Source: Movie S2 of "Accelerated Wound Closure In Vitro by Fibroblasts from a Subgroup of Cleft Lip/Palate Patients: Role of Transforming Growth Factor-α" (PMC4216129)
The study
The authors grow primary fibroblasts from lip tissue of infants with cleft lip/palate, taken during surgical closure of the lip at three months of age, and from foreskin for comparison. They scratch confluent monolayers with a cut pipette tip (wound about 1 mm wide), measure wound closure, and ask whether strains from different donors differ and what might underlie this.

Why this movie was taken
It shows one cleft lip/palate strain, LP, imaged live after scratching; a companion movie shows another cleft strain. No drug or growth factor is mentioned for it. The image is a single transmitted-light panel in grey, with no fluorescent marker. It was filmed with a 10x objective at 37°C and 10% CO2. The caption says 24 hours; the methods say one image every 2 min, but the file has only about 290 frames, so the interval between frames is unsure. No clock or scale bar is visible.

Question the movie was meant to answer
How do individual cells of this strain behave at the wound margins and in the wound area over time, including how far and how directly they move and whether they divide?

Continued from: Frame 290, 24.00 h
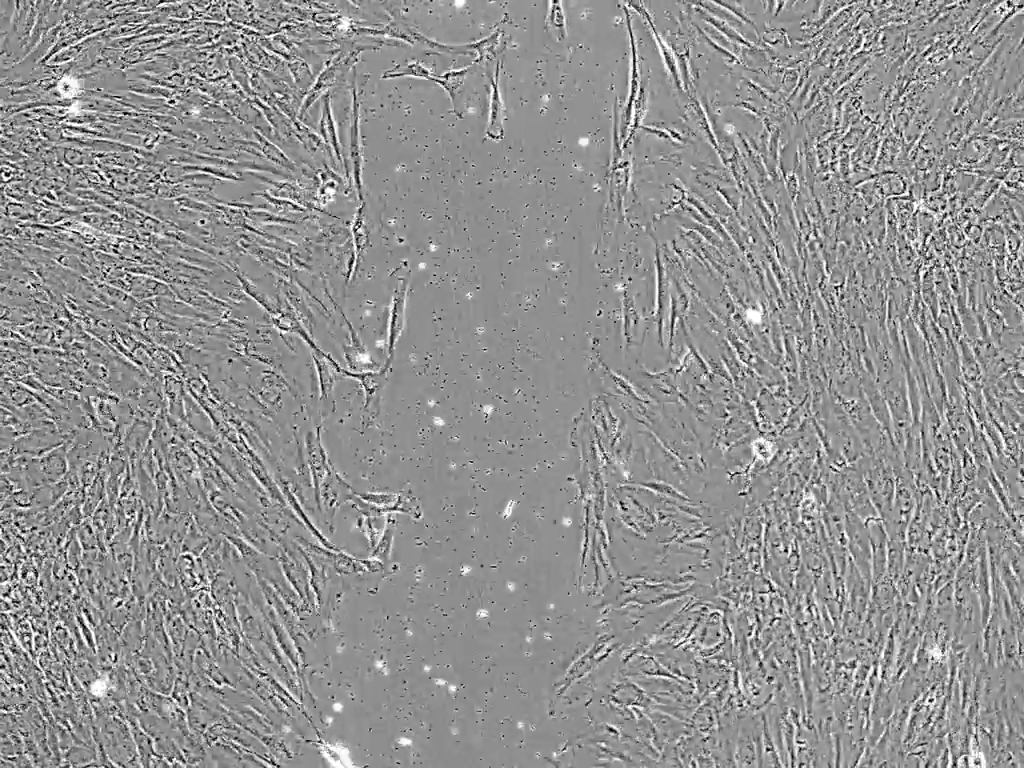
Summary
After scratching, these fibroblasts first repair their own attachment. From 0 to about 2.7 h, the torn, folded border cells flatten and rebuild contact with the dish, and the gap barely narrows. Loss of neighbours on one side then lets them protrude, probably through actin-driven lamellipodia, while adhesions to the dish and to cells behind hold their rears. Slender leaders push out from about 3 h, and followers occupy the space behind them.

Division runs alongside from about 2.2 h to the end, both deep in the monolayer and at the margins. Cells draw in within minutes, stay bright for about half an hour, become two-lobed and re-spread as paired profiles, usually within an hour. Mitotic cells are known to take their focal adhesions apart (PMC9106588), which would explain why leaders stop while rounded. Division can also add cells to the gap, as near the top left by 23.34 h. A cell high on the left that shrank and split into unspread bodies probably died.

The centre stays open, yet both borders advance by small gains: roughly 83% of the starting gap remains at 8.06 h, 70% at 11.71 h, 57% at 17.36 h and 40-50% at 24 h.

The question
The movie answers this partly. Division is clear: a left-margin cell gives two spread cells at 2.8-3.6 h, a right-margin leader becomes two-lobed at 7.97 h and gives two spread daughters by 8.97 h, and a left-edge leader divides at about 13.9-14.6 h. Migration is individual but loosely collective: each border gains about a quarter of the original gap, while few cells separate (low right by 13.29 h, top left by 23.34 h). In the companion movie of strain XB, isolated cells already stand out in the gap by about 8 h, and cells from the two sides mingle across it by the end. LP leaders are weakly directed, often turning along the edge (11.71 h, 18.60 h), although the borders make net inward progress. Absolute speed and path straightness remain unanswered without cell tracking, a scale bar or a certain frame interval. Two cleft strains cannot show whether this behaviour is cleft-specific.

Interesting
1. Many leaders and gap cells lie near the wound axis, parallel to faint streaks in the scraped area. On the right, the monolayer far from the edge already ran along that axis at the start, so leaders there may simply keep their old order. On the left, deep cells ran obliquely, about 45-55 degrees from the axis, while edge cells lay within about 20-30 degrees of it by 17-24 h, so something turned them: grooves, combed matrix, or alignment to the free edge. Scratching is known to damage matrix (PMC12731330). I am confident of the alignment, not its cause. Compare scratches with removable-barrier gaps, and stain fibronectin and collagen.

2. Fibroblasts divide deep in the dense monolayer as well as at the edge, so confluence does not fully arrest this strain and free space is not required for mitosis. I found roughly 110-160 brief roundings in the field, few in the first 2 h, with no excess near the margin. A diffusible wound signal or the medium could contribute. I am confident of deep divisions, less so of the spatial pattern, since cell density differs. Map EdU or FUCCI signal against distance from the wound, with unwounded controls and mitomycin C.

3. Early border change includes re-spreading of folded cells, which lasts over two hours and barely narrows the gap, so an initial closure rate may measure recovery from tearing rather than migration. I am fairly confident. Label membranes, compare barrier gaps, and block re-spreading with FAK or Rac inhibitors.

